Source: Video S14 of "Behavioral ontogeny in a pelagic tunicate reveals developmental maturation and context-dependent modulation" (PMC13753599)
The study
The authors film larvae, juveniles and adults, track body points with DeepLabCut, and sort body postures and movements into recurring states with unsupervised methods, including a hidden Markov model. Adults are filmed inside and outside the house, a secreted extracellular filter-feeding structure that encases the trunk.

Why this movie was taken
It is an example of an in-house adult assigned to one model state, S4. The animal is a day-5 adult of a cultured line from wild animals, sex not determined, in a circular agarose arena 10 mm wide and 3 mm deep in filtered sea water. Synechococcus cyanobacteria were added to mark houses. Single monochrome view under 850 nm infrared light; no fluorescent marker. Recordings were made at 30 frames/s; the clip's playback rate is not stated and no clock or scale bar is visible in the supplied frames. The paper's calibration is 11.56 µm/pixel, but it is unsure whether this clip was rescaled.

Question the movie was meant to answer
What do the body, tail and position of an in-house adult do during this state?

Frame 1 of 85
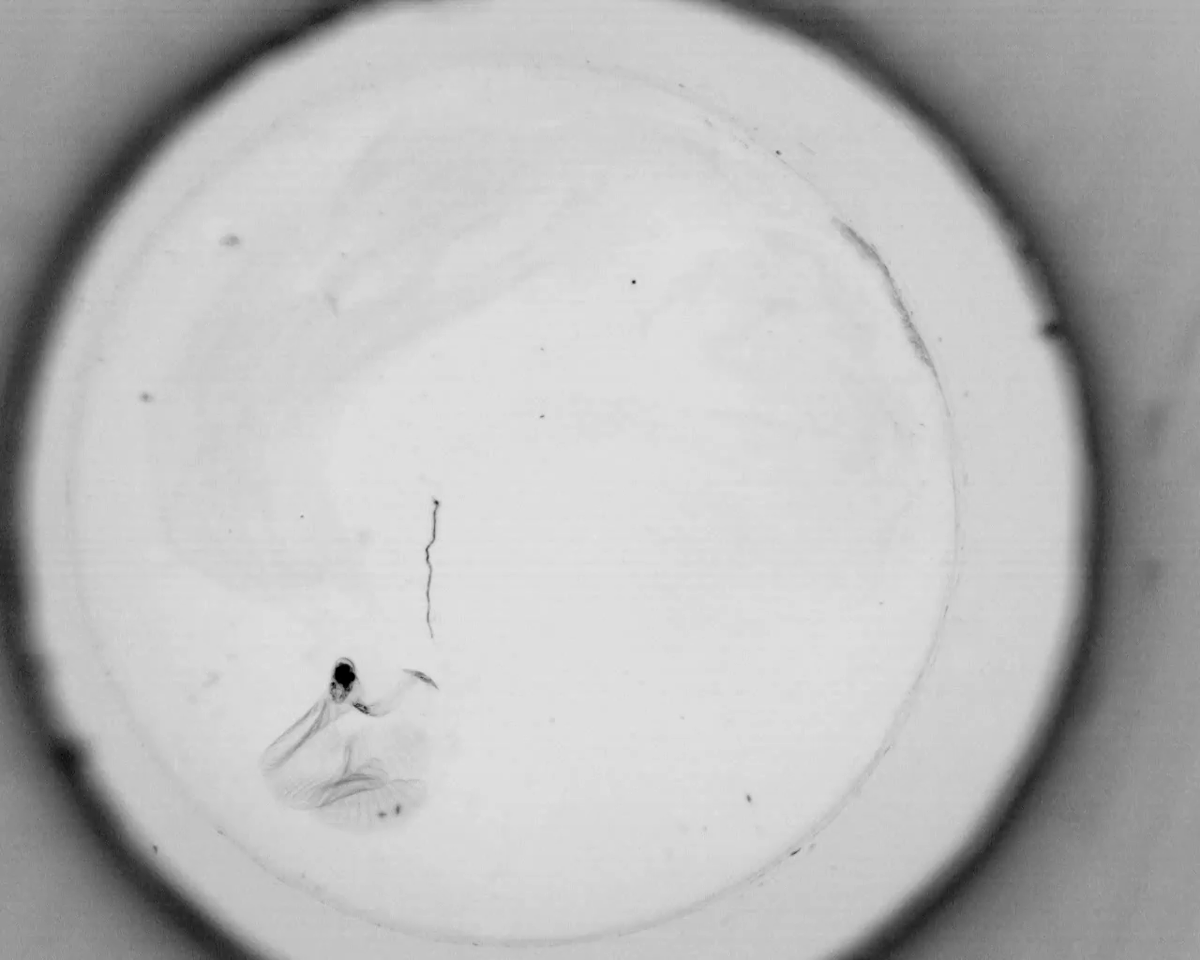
This is a day-5 adult *Oikopleura dioica* in its house, a cellulose-and-protein filter secreted by the trunk epithelium. The compact trunk holds the pharynx, gut and gonad; its opaque mass is probably the gut and its contents, perhaps with gonad, while the paler, granular end facing the filters is probably the mouth region. The muscular tail, stiffened by a notochord, arises from the trunk.

In feeding appendicularians generally, tail undulation pumps water through the house, and the food-concentrating filter retains particles that ciliary currents in the pharynx then draw to the mouth. Water leaving the house can also propel it. Here, the ribbed, folded bands and the paired strands converging on the trunk are probably these filters, made visible by trapped material, perhaps the added *Synechococcus*; most of the clear house wall is invisible.

The experiment asks what trunk, tail and whole-animal position do during model state S4. At this moment the animal is in its house toward one side of the arena, with its tail strongly curved away from the trunk. Only a bend just beyond the tail's root and another near its tip stand out, with faint stretches between, probably because the flat tail is twisted there or moving faster. One frame cannot distinguish a beat from a held bend, nor show whether water is flowing.

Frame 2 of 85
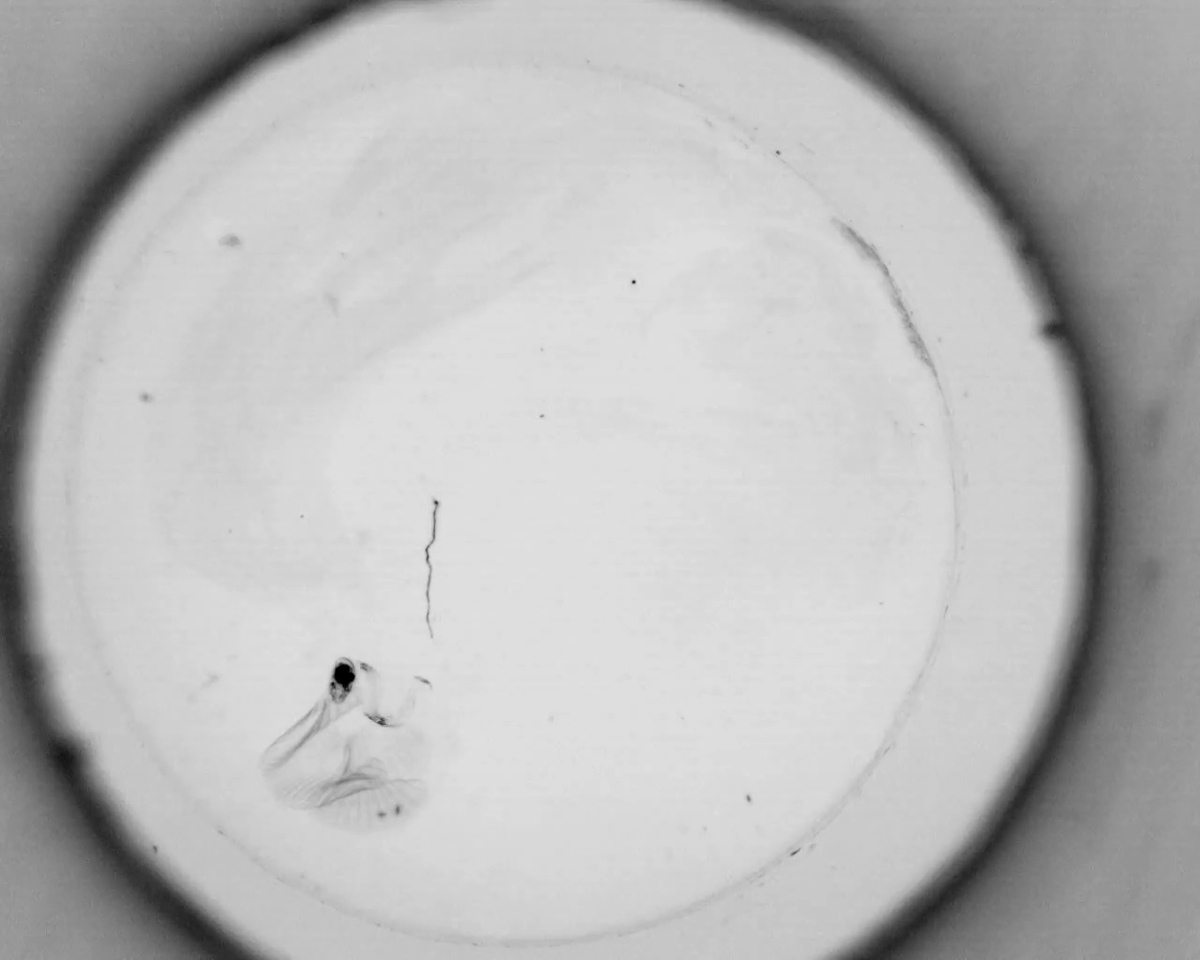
The tail is beating rather than holding a bend: the single curve of the last frame has become a fuller wave. It now has a crest beside the gut end of the trunk, a trough slightly farther toward the tail tip than before, and a rise to the tip. Known anatomy suggests how: rows of flat muscle cells on either side of the notochord contract alternately under caudal motor neurons, while the notochord resists shortening. The trough's shift fits a bend travelling tipward, but two frames of a fast beat could mislead about direction.

The trunk and filters stay in place, so this beat produces no visible locomotion. It probably serves to pump water through the house, although no particle movement shows flow here.

The crest and trough stand out sharply, probably because the tail briefly slows there at reversal, while faster segments blur.

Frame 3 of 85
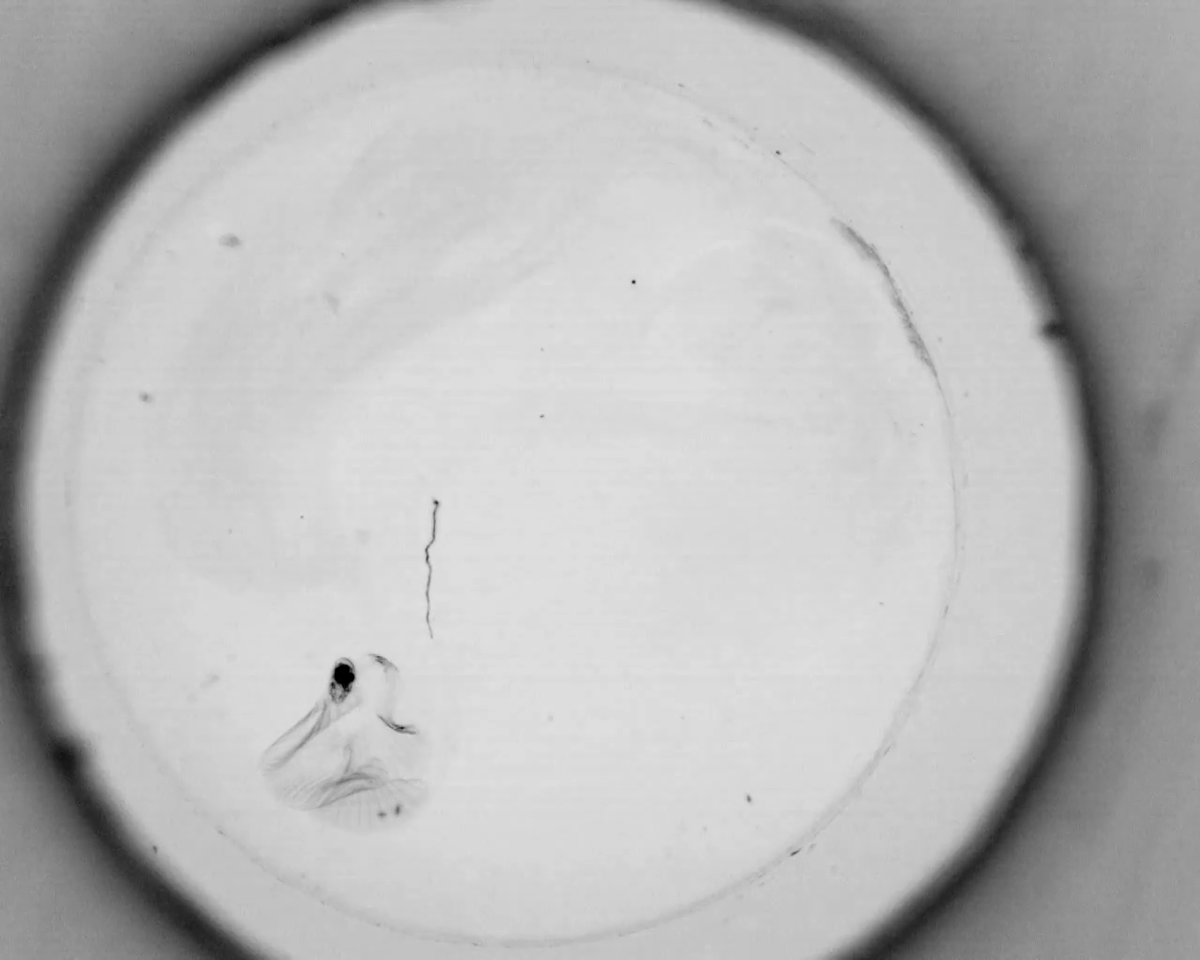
The tail is sending bends from base toward tip, the pattern that would push water along the tail chamber of the house. The crest that lay beside the gut has moved away from the trunk, the trough has advanced by a similar distance, and the tip, raised a frame ago, has swung down as the trough reaches the end of the tail. These coordinated shifts, roughly a quarter of a cycle, strengthen the case for a tipward wave, although a faster beat sampled too sparsely could still mislead.

Muscle activation probably passes tipward along each side of the tail, with the sides alternating.

The trunk and filters have not shifted. So far the animal is beating in place, which fits pumping, but over so short a time nearby particles show no clear drift to confirm flow.

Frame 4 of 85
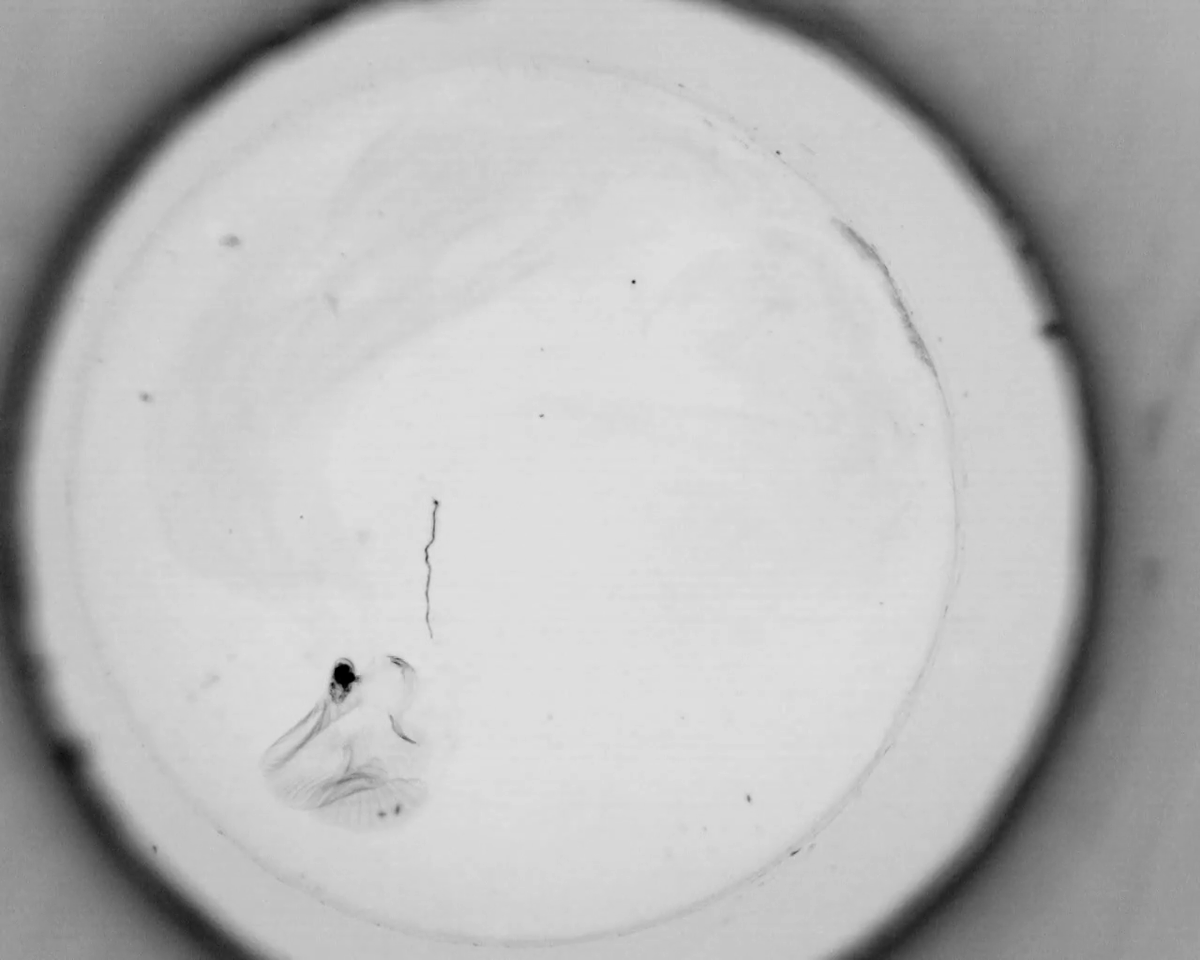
The bend is travelling on toward the tail tip, now over a third successive interval. The crest has moved farther from the trunk, and the trough, which cupped the end of the tail a frame ago, has largely run off it. The last stretch now slopes steeply, with the tip swung lower still. Similar steps in one direction make a tipward wave the simplest reading, though sparse sampling of a faster beat remains possible.

A small dark nub has appeared on the side of the trunk facing the tail, beside the gut. It is probably the tail root, seen as it slows or twists, perhaps as muscle near the base starts the next bend on the opposite side. A faecal pellet emerging is less likely but not excluded; a nub that comes and goes with the beat would favour the tail root.

The trunk and filters again hold their places, so this stroke bends the tail without visibly moving the animal or its house.

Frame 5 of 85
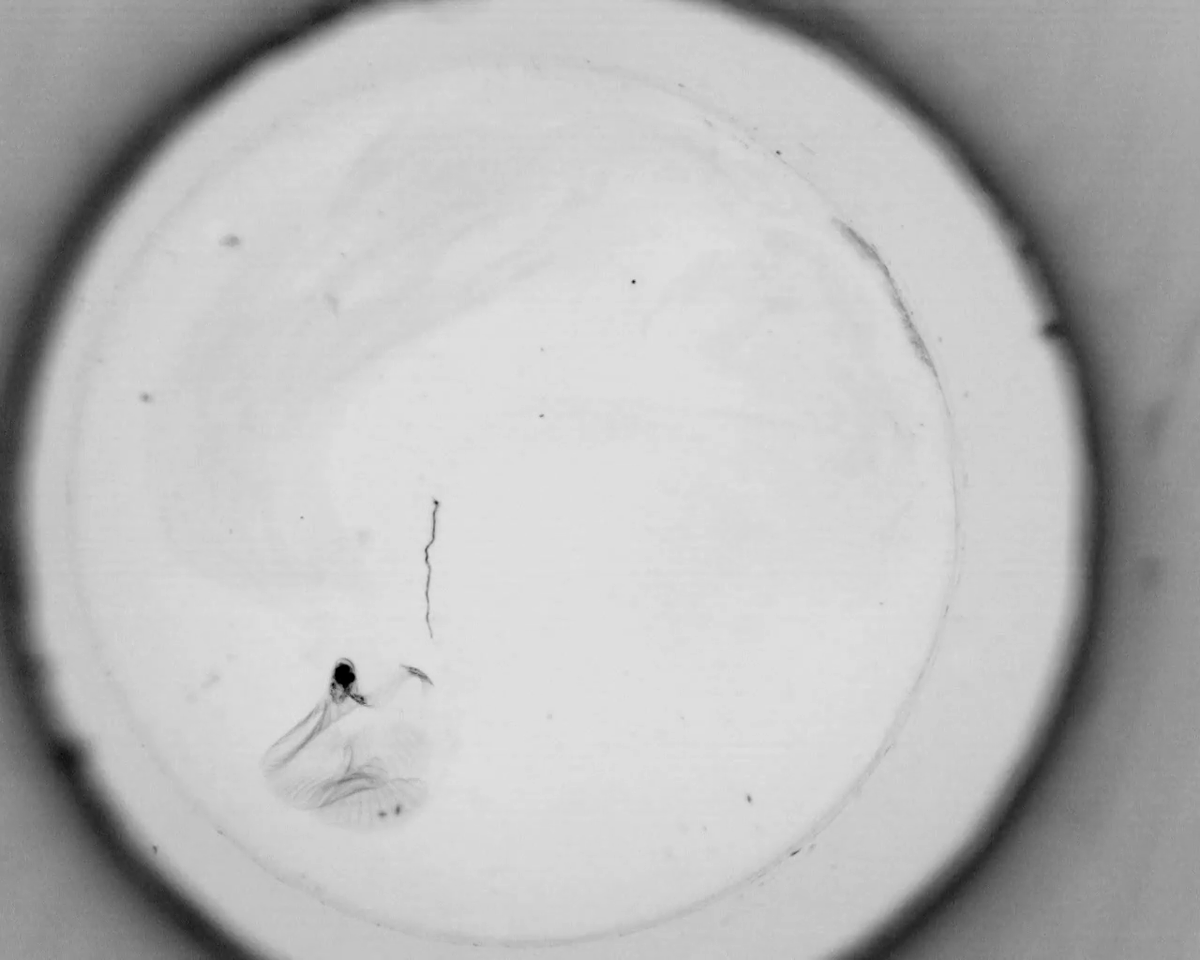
The tail is starting the opposite half of its beat. Its base has emerged from the trunk near the boundary between gut and pharynx and slopes toward the filters, then the tail rises faintly to the older crest. A new trough has therefore formed close to the trunk, while the crest has moved on toward the tip. Probably the muscle along one side near the base is now contracting as its partner relaxes, with the notochord turning that shortening into a bend.

The nub beside the gut has gone as the base appeared, favouring the tail root over a faecal pellet. The nub was probably the first sign of this trough, which puts the half-cycle at two to three frames after the crest lay beside the trunk, if the beat is not undersampled. The tip is no longer distinct, probably because it is sweeping fast or has twisted.

The trunk and filters stay put, so the animal still beats in place, consistent with pumping.

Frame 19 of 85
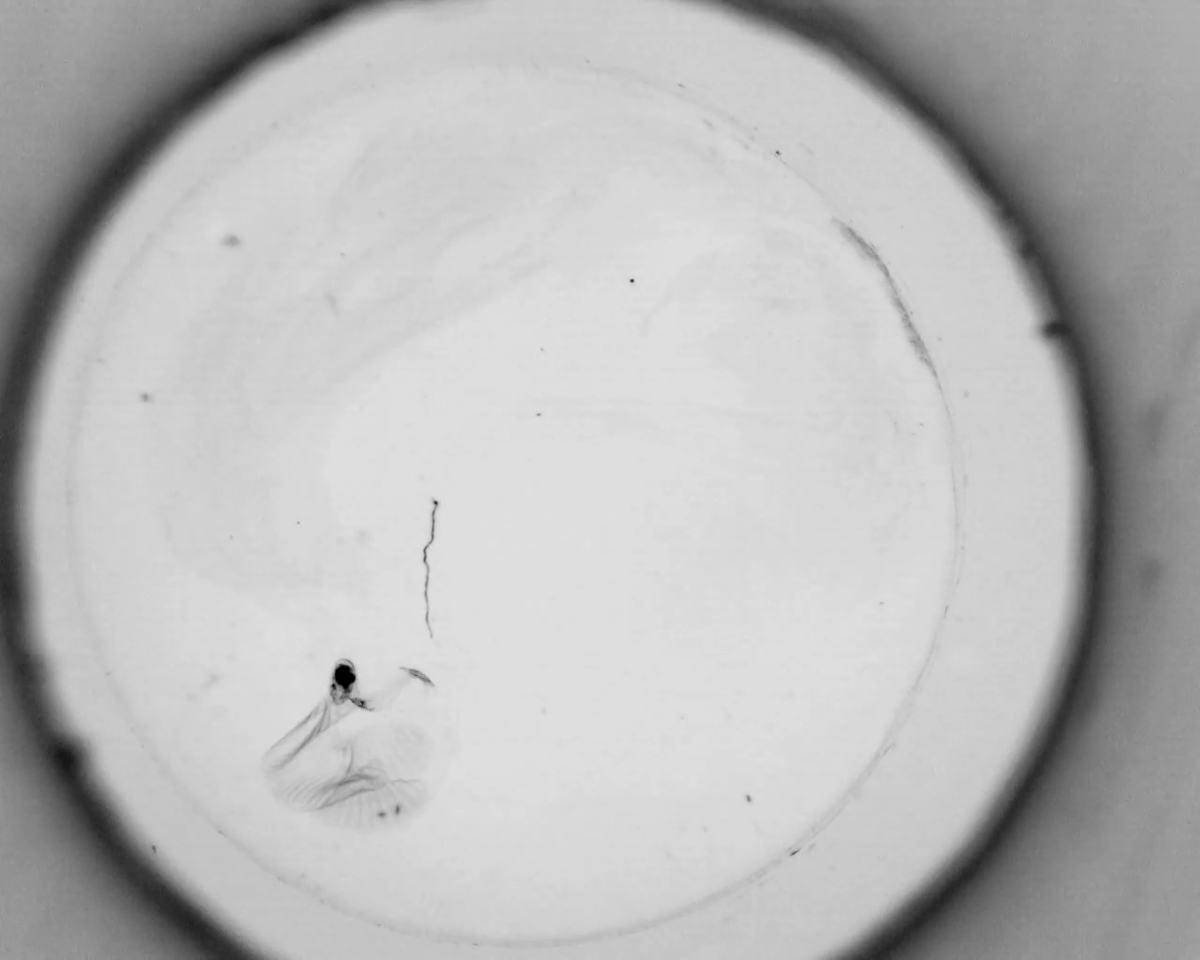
The animal is sustaining a regular, near-stereotyped beat, as expected if a motor rhythm generator in the tail nerve cord or caudal ganglion is driving the tail muscles continuously. The tail has returned to almost the same posture: its base emerges beside the pharynx into a new trough, with the crest farther out, both only slightly advanced. In between, bends formed near the trunk and moved tipward about three times.

The wave recurs about every 4.6 frames. If each frame is one original 30 frames/s exposure, that is about 6.5 beats per second, provided the beat is not undersampled. One-day-old *O. dioica* pumping in their houses beat at about 3, 6.5 and 10.8 per second at 5, 15 and 25°C (PMC10688231), so this rate is plausible.

The trunk, converging filter strands and ribbed bands keep their arrangement and position, so the house is probably anchored or balanced while the tail works. The water outside is not still: a free particle nearly 2 mm from the trunk on its gut side has crept steadily toward the animal, at roughly 0.1 mm/s if the paper's calibration holds, while fixed marks in the arena have not moved. The beat is probably drawing water toward the house, although general drift in the arena is not excluded. Food capture remains unseen.

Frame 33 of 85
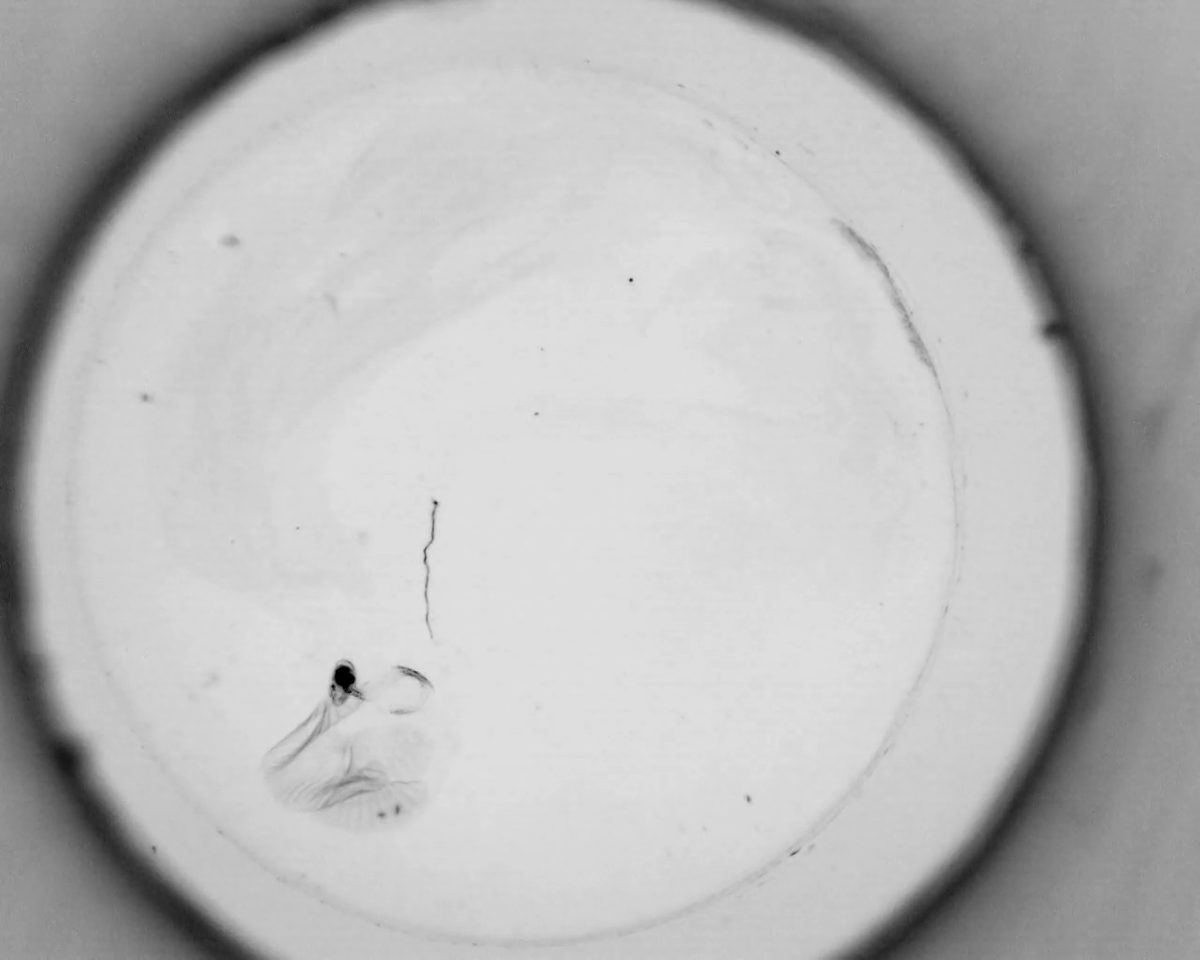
The animal keeps pumping at the same rhythm, and the tail again leaves the trunk beside the pharynx as one bend begins and the older crest lies farther out, close to the posture of the previous note but probably slightly earlier in the beat. The wave still recurs every four to five frames and still runs tipward.

The tail's end is now distinct, hooked back toward the trunk beneath the crest. As the crest travels outward, the end first drops steeply and then folds under, so the outer tail bends far more than the base allows one to see. Probably the muscle bends the tail actively while its thin, flexible end lags against the water, with the notochord preventing buckling.

The trunk and filters keep their position and arrangement, and the filters neither swell nor collapse detectably. The free particle on the gut side has kept creeping toward the animal at about the same speed, and others farther off also drift, so the tail is probably moving water continuously around a stationary house. State S4 so far pairs vigorous tail work with a stationary animal, consistent with steady filter feeding.

